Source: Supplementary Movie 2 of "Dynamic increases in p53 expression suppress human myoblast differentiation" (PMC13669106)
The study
The authors use live single-cell imaging to follow levels of the transcription factor p53 in immortalized human skeletal myoblasts (clonal line M007) after a switch to low-growth-factor differentiation medium, in which myoblasts may fuse into multinucleated myofibers or stay single.

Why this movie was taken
It is the example without added drug; a companion brightfield movie shows cell shape, and other movies show cells given the MDM2 inhibitor Nutlin-3. The cells carry p53 fused to the yellow fluorescent protein Venus, measured by the authors as mean nuclear signal; brighter yellow means more p53-Venus. Single panel, Venus channel only, widefield, 20x objective. Medium was switched at the start of imaging. One frame every 5 min; the printed clock runs from 0 h 0 m to 49 h 50 m. Scale bar 100 µm.

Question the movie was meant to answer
Does the p53-Venus signal in individual cells change over time in differentiation medium, and if so when, how, and in which cells?

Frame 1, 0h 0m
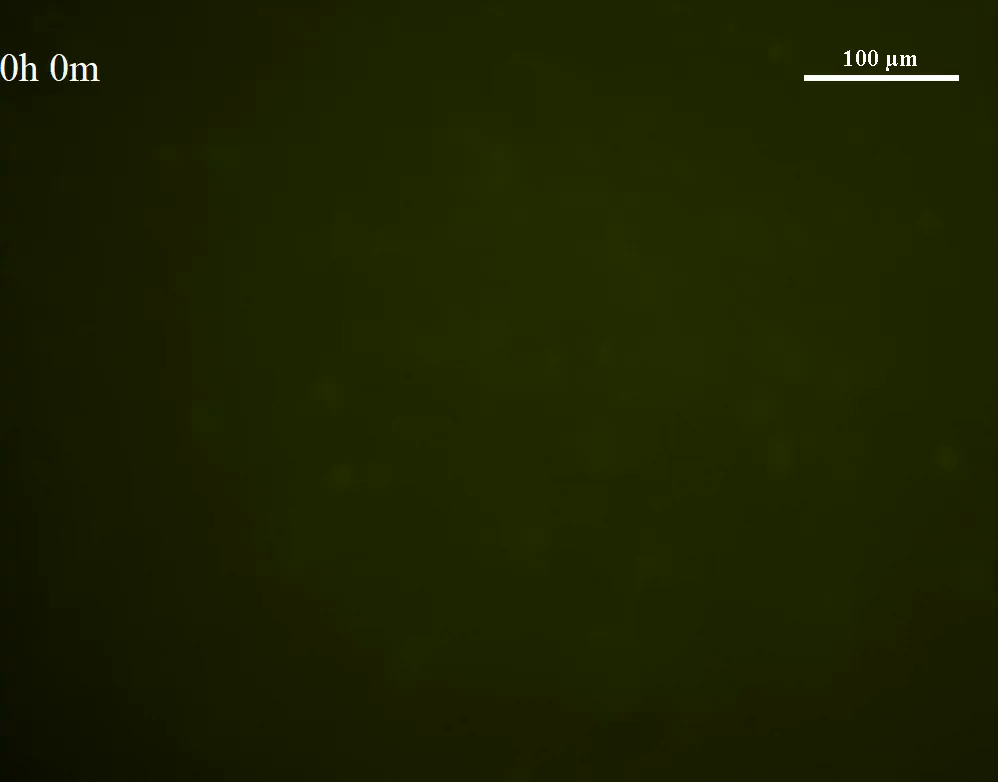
These are human skeletal myoblasts at the moment growth factors are withdrawn, when each cell can leave the cell cycle and fuse with neighbours into a multinucleated myofiber or remain single. Every cell carries p53 fused to Venus, so nuclear brightness reports how much p53 it holds. In other cell types, p53 is made continuously but the ubiquitin ligase MDM2 marks it for proteasomal destruction within tens of minutes. p53 also switches on the MDM2 gene, and this delayed negative feedback can turn a stress signal, such as DNA damage, into repeated pulses. The level therefore mostly reflects the balance of synthesis and degradation, and the experiment asks whether differentiation shifts that balance without drug, and whether all cells respond together.

At the switch, the myoblasts hold little p53-Venus: only a few faint patches about the size of nuclei, roughly 15 µm across, rise above the haze, and no nucleus stands out strongly. That fits efficient turnover in unstressed cells, though the haze and uneven illumination could hide small differences between them. The slightly brighter patches may be cells with a little more p53, or just rounded or autofluorescent cells. Cell outlines are not visible, so neither cell number nor fusion state can be judged here.

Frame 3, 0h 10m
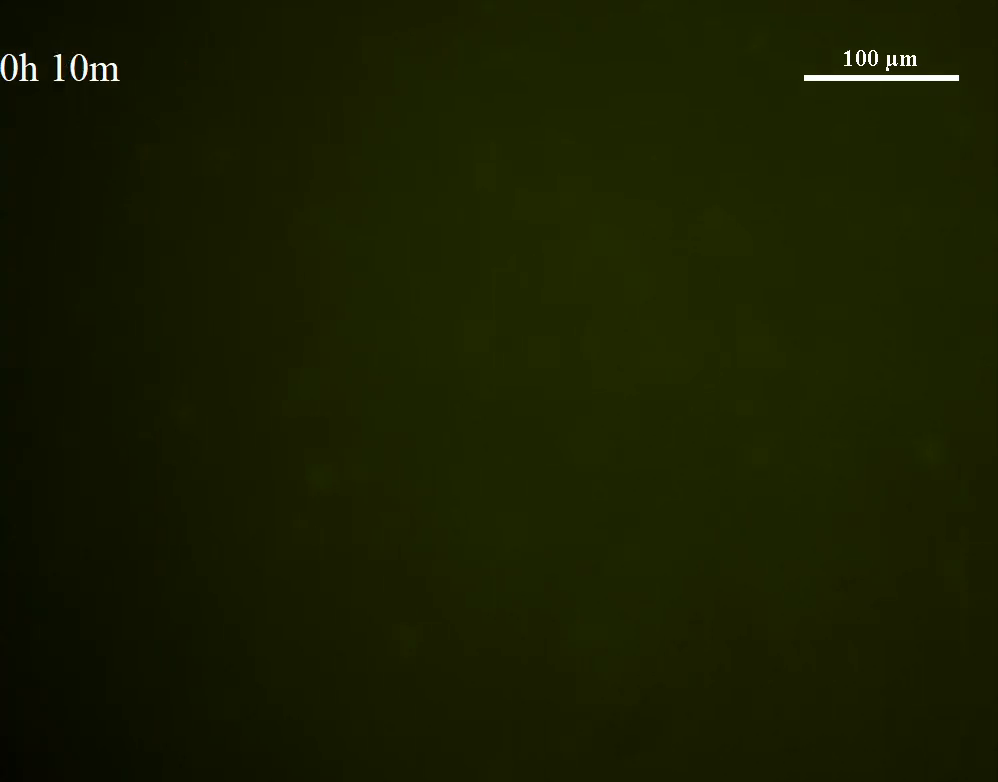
The myoblasts show no detectable p53 response in the first ten minutes after growth factors are withdrawn: the same few nucleus-sized patches remain barely above the haze, and no new nucleus emerges. The slight dimming includes the cell-free haze, so it does not show p53 being lost, and the faint patches shift together, which rules out reading that as migration.

A flat start is expected even if differentiation does eventually alter p53. Blocking MDM2 would let p53 build up only as fast as it is made, and newly made Venus must also mature before it fluoresces, so ten minutes is probably too short to lift a nucleus clear of this background. What these frames argue against is a large, immediate jump caused by the medium change itself; a small change in individual cells could still be hidden. The persistence of the patches suggests they are real cells, but not whether their faint signal is p53-Venus or autofluorescence.

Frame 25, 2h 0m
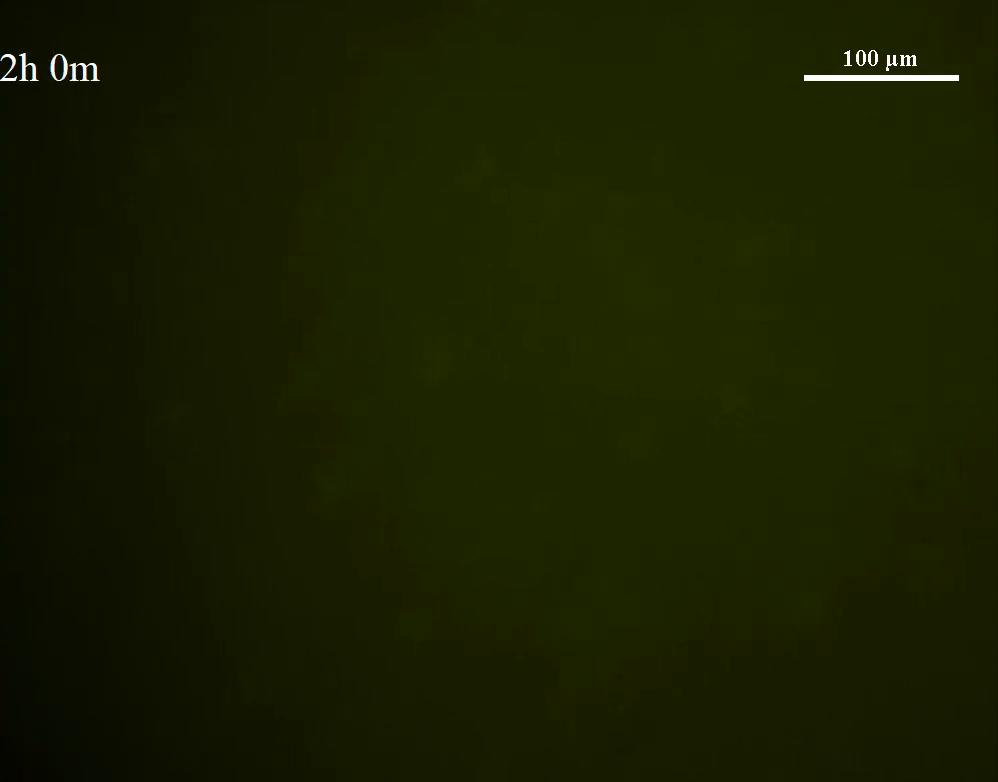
The myoblasts still show no shared p53 rise two hours after growth factors were withdrawn, but one is still dividing, and division alone makes a cell stand out. In the companion brightfield movie of this same field, a myoblast near the middle rounds up by about 1 h 5 min and has split in two by 1 h 40 min. Its fluorescence roughly doubles over that time, then fades by about 2 h 25 min as the daughters flatten. A round cell is thicker, and p53-Venus is probably released from the nucleus during mitosis, so this brief peak does not require new p53. The other clear patch nearby moves roughly 30 µm within a broad, flat cell that is retracting and shifting.

The flat background does not yet show that degradation is unchanged. In the matching movie with the MDM2 inhibitor Nutlin-3, where degradation is strongly blocked, nuclei are no clearer than here at two hours and begin to emerge only at about 5 to 6 h. In mouse C2C12 myoblasts p53 has been reported to rise briefly in the first hours of differentiation (PMC5918193), and a modest rise of that kind could be hidden here.

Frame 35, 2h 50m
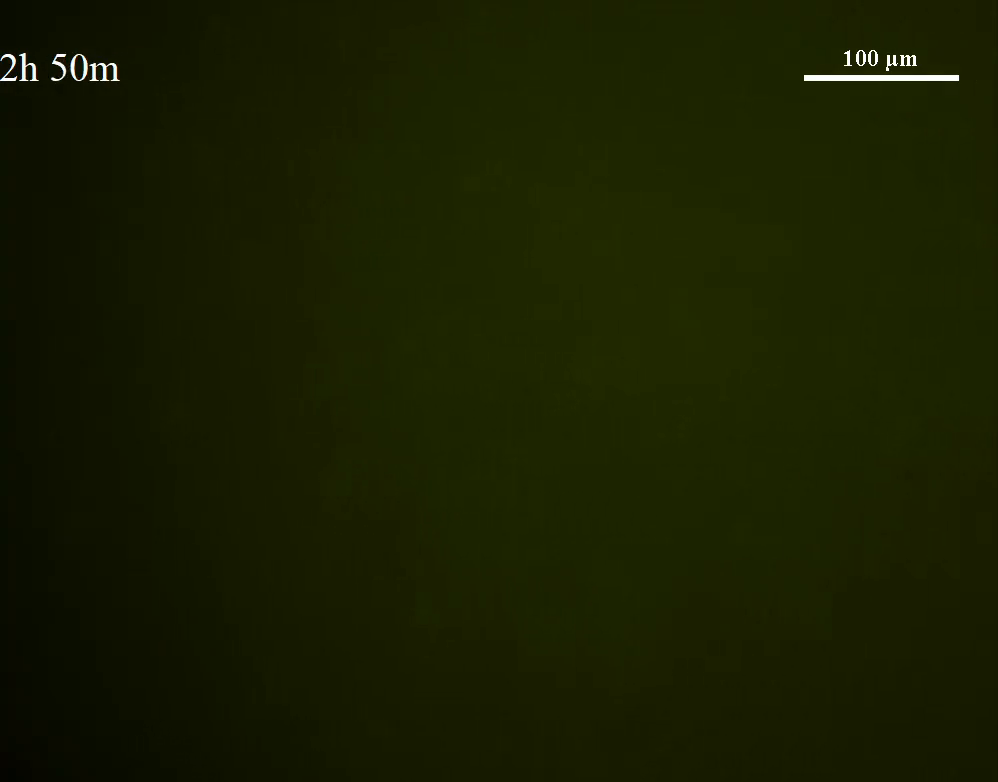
The myoblasts still hold p53 near the detection limit almost three hours after growth factor withdrawal, and no nucleus brightens in a way that lasts. The faint cell-sized patches visible at 2 h are even harder to separate from the haze by 2 h 50 min; at least one is lost because its two daughter cells have flattened after division. Between 2 h 15 min and 2 h 40 min the haze everywhere steps up and then back down, so this is a change in illumination or background, not cells gaining and losing p53.

In other human cells, DNA breaks can drive p53 pulses within hours of damage. No large shared pulse is visible here, but the absence is weak evidence: with Nutlin-3 blocking degradation, the nuclei in the matching movie are still not distinguishable from untreated ones at this time. Small, isolated or even modest shared rises could therefore be hidden, and a response tied to later steps of differentiation would not be expected yet.

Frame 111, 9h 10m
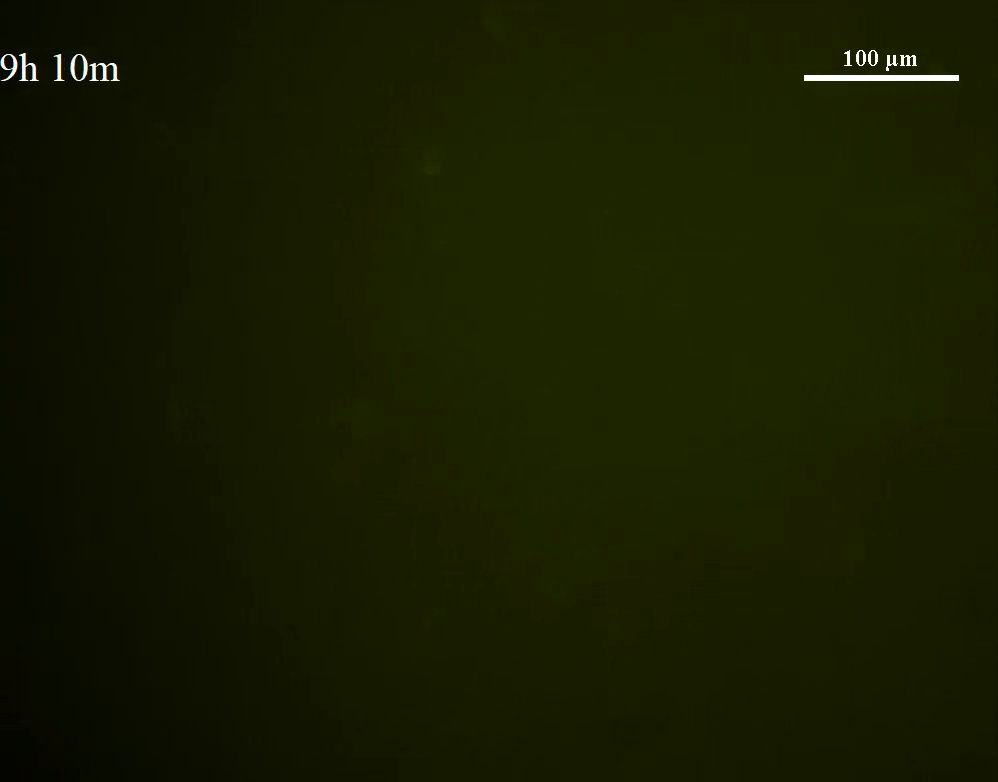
The myoblasts as a population still keep p53 low nine hours after growth factor withdrawal. By this time the flat period carries weight: with Nutlin-3 blocking MDM2, many nuclei in the matching movie have emerged from the haze by 8 to 9 h, while few cells stand out here. Differentiation medium alone has therefore not slowed p53 degradation to anything like that extent.

The clearest signal, a compact spot roughly 10 µm across, belongs to a myoblast rounding up, most likely to divide. In the companion brightfield movie the cell draws in from a flat shape at about 8 h 35 min and is a bright-edged sphere by 8 h 55 min, and its fluorescence rises about fourfold in that short time. A jump this fast follows the change in shape, since a sphere stacks more of the cell's fluorescence in one place, rather than slow accumulation of p53. A second rounded cell about 45 µm away is much fainter, so cells also differ in how much fluorescence they hold. The broader patch visible at both 8 h 5 min and 9 h 10 min lies over a still flat cell.

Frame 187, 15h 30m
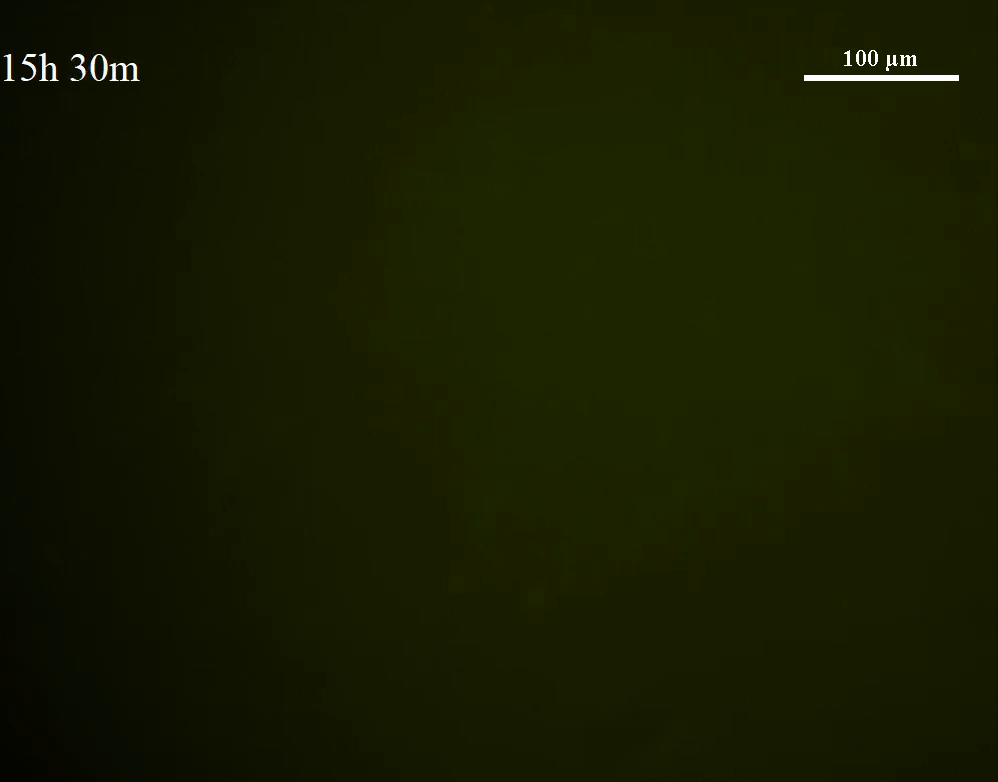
The myoblasts still show no shared p53 rise more than fifteen hours into differentiation medium, and the brightest isolated signals come from cells that are still dividing. The compact cell of 9 h 10 min splits at about 9 h 45 min to 10 h in the companion brightfield movie, and the two spots about 13 µm apart at 10 h 15 min are its daughters. As they flatten, their signal returns by about 11 h 25 min to the level the mother had before rounding, so division, not death or a p53 pulse, explains this rise and fall.

The broader patch is a second division: that cell rounds by about 9 h 30 min, splits by 10 h, and the two daughters spread side by side, giving the spindle-like shape roughly 40 µm long. Further cells divide at about 11 h 35 min and 13 h 15 min; the close pair at 13 h 25 min is again two daughters, with a bright phase of only about an hour. So growth factor withdrawal has not yet made every cell leave the cell cycle. One faint patch drifts about 25 µm inside a flat cell without rising much, which fits steady low p53 or autofluorescence.

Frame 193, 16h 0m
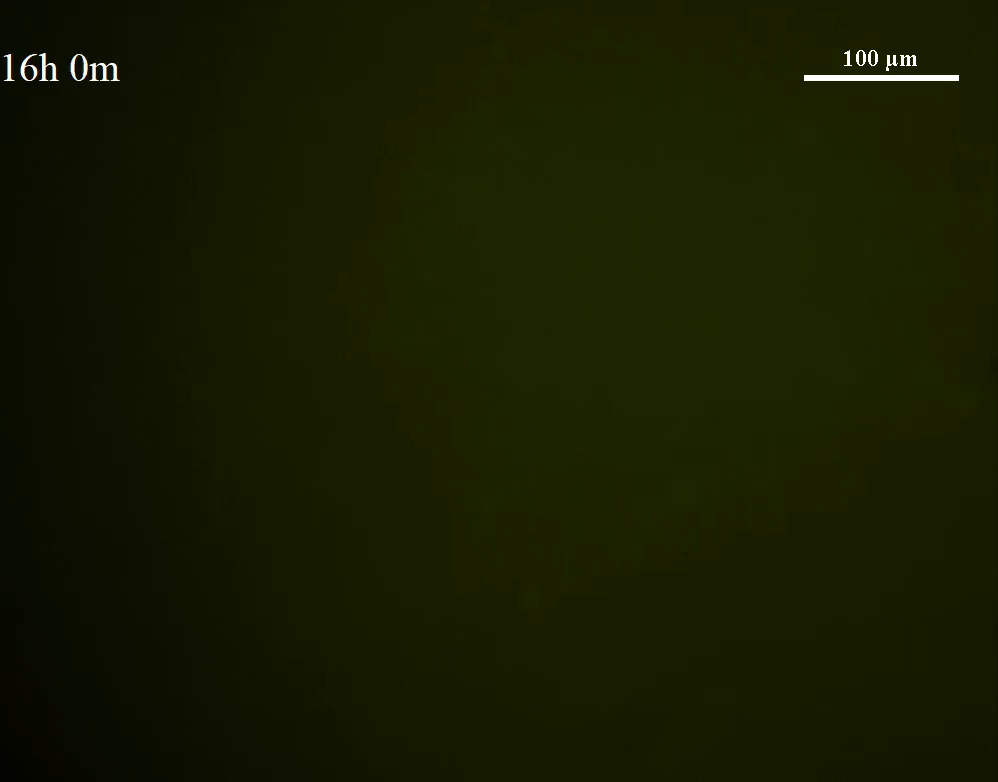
The myoblasts show no shared p53 rise over this half hour, but at least one more cell is entering division sixteen hours into differentiation medium. Its weak patch, below the middle of the field, strengthens about twofold between 15 h 25 min and 15 h 55 min. In the companion brightfield movie this cell rounds up at the same time and by 16 h shows a dark bar across its centre, probably the chromosomes lined up in metaphase. The brighter patch therefore reports rounding, not p53 accumulation. Another cell close to the edge of the field rounds up in parallel and becomes slightly clearer.

The persistent faint patch, about 15 µm across, lies within a flat cell, has moved only a few micrometres, and neither builds nor decays, which argues against a strong p53 pulse there during this interval. In many myoblast cultures, cells are leaving the cell cycle and starting the muscle program by about this time; here, some plainly have not.

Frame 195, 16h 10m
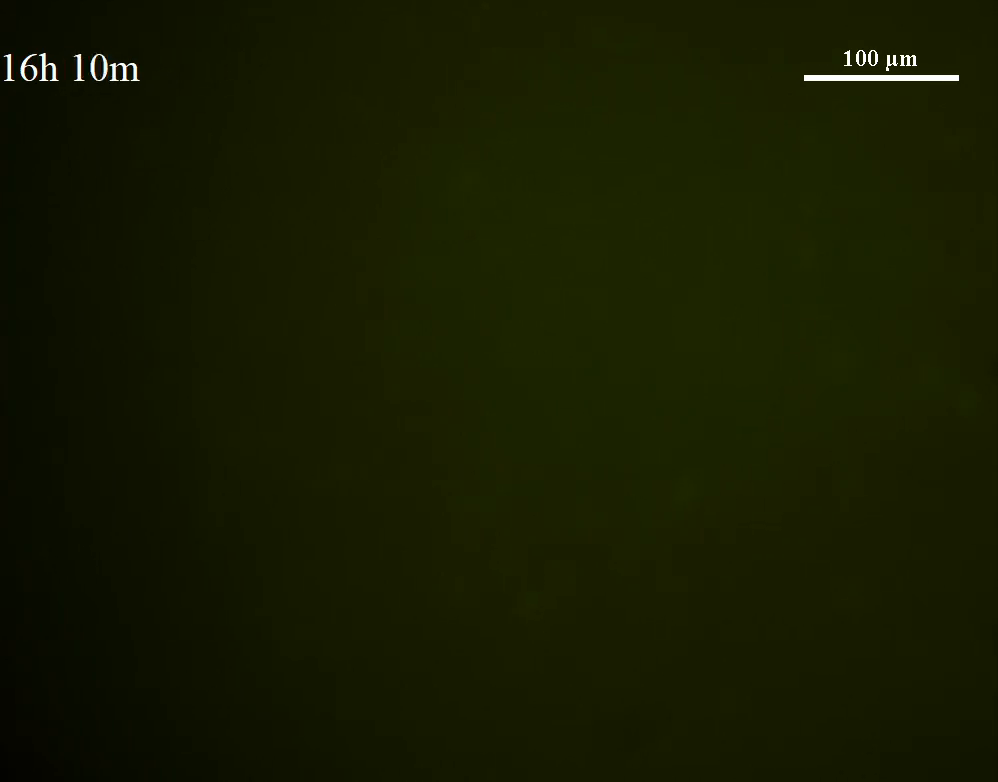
One myoblast divides within these ten minutes, while the population keeps p53 low. In the companion brightfield movie the rounded cell below the middle of the field separates into two round daughters between 16 h and 16 h 10 min, and its fluorescent patch lengthens along the same axis. Division this late means that some cells remained in the cycle sixteen hours after growth factors were withdrawn. The daughters share a weak signal, with no jump that would suggest p53 activation during mitosis.

The weak patch close to the edge of the field is another rounded cell, and the faint patch followed for several hours stays in place in a flat cell at about the same strength. Ten minutes is short for p53-Venus to build up, so this interval mainly rules out an abrupt change. The slight dimming of the haze is background, not p53 loss.

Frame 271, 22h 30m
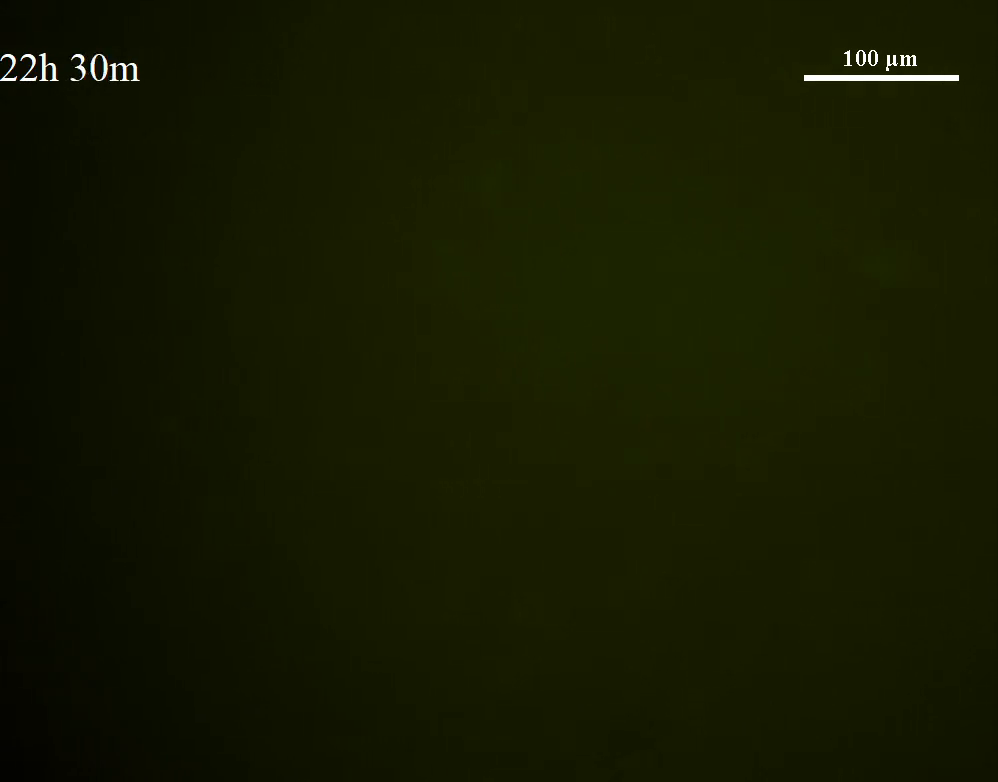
The myoblasts still show no shared p53 rise after more than twenty-two hours in differentiation medium. With MDM2 blocked by Nutlin-3, the matching movie has several times more bright spots by now, so differentiation medium alone is not producing a comparable build-up of p53.

The short-lived spots again follow cell shape. The daughters of the 16 h 10 min division flatten and are lost by about 17 h 50 min. In the companion brightfield movie, the spot at 18 h 15 min to 19 h 20 min is a cell that stays round for over two hours and flattens by about 19 h 45 min, and the one near 20 h 20 min is another rounded cell, flat again by 20 h 55 min. Each signal disappears as the cell spreads, so neither is good evidence for a p53 pulse. The faint patch in a flat cell, followed since earlier hours, strengthens slightly and then fades by about 17 h 30 min, which could be a small p53 change or the cell thickening.

At 22 h 30 min the elongated signal, roughly 40 µm long, lies over adjoining flat cells. A patch about 20 µm across, faintly visible since about 20 h 25 min, moves with the margin of a flat cell and does not brighten.

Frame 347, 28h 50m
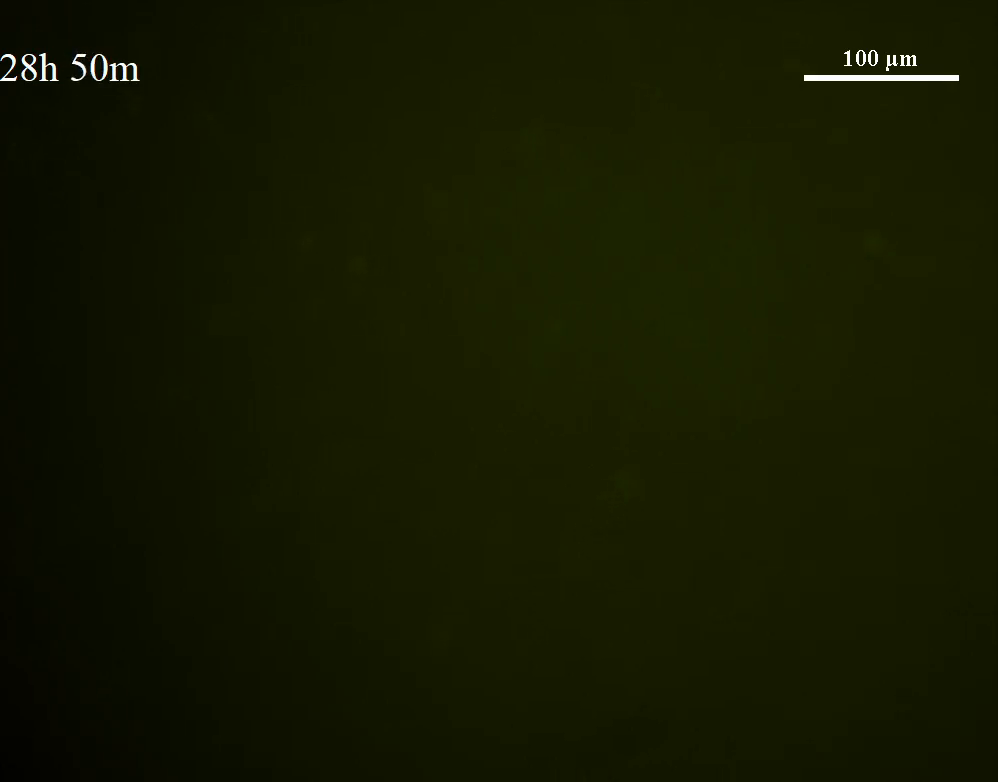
A few myoblasts are dying or detaching after a day in differentiation medium, and they give the most compact signals, while the population still shows no shared p53 rise. In the companion brightfield movie, the spot about 10 µm across at 26 h 45 min lies on a dark, lobed, shrunken cell. Another cell collapses from flat to shrunken between 26 h 40 min and 27 h 5 min, and its signal appears just as suddenly, then weakens. The elongated signal also proves to be neighbouring cells: one of them contracts into a compact body within about five minutes, near 28 h 10 min, and brightens, while its neighbour stays flat. Changes this fast come from collapse and condensed, probably autofluorescent material, not from p53 being made.

One flat cell behaves differently. A patch about 15 µm across emerges at about 24 h, holds nearly steady for roughly three hours and fades by 28 h, without the cell rounding. A nucleus-sized signal lasting hours in a spread cell is the best candidate so far for a modest p53 pulse, although it is only just above the haze and could also be a thickened region. Other cells do not follow, so any p53 change remains individual.

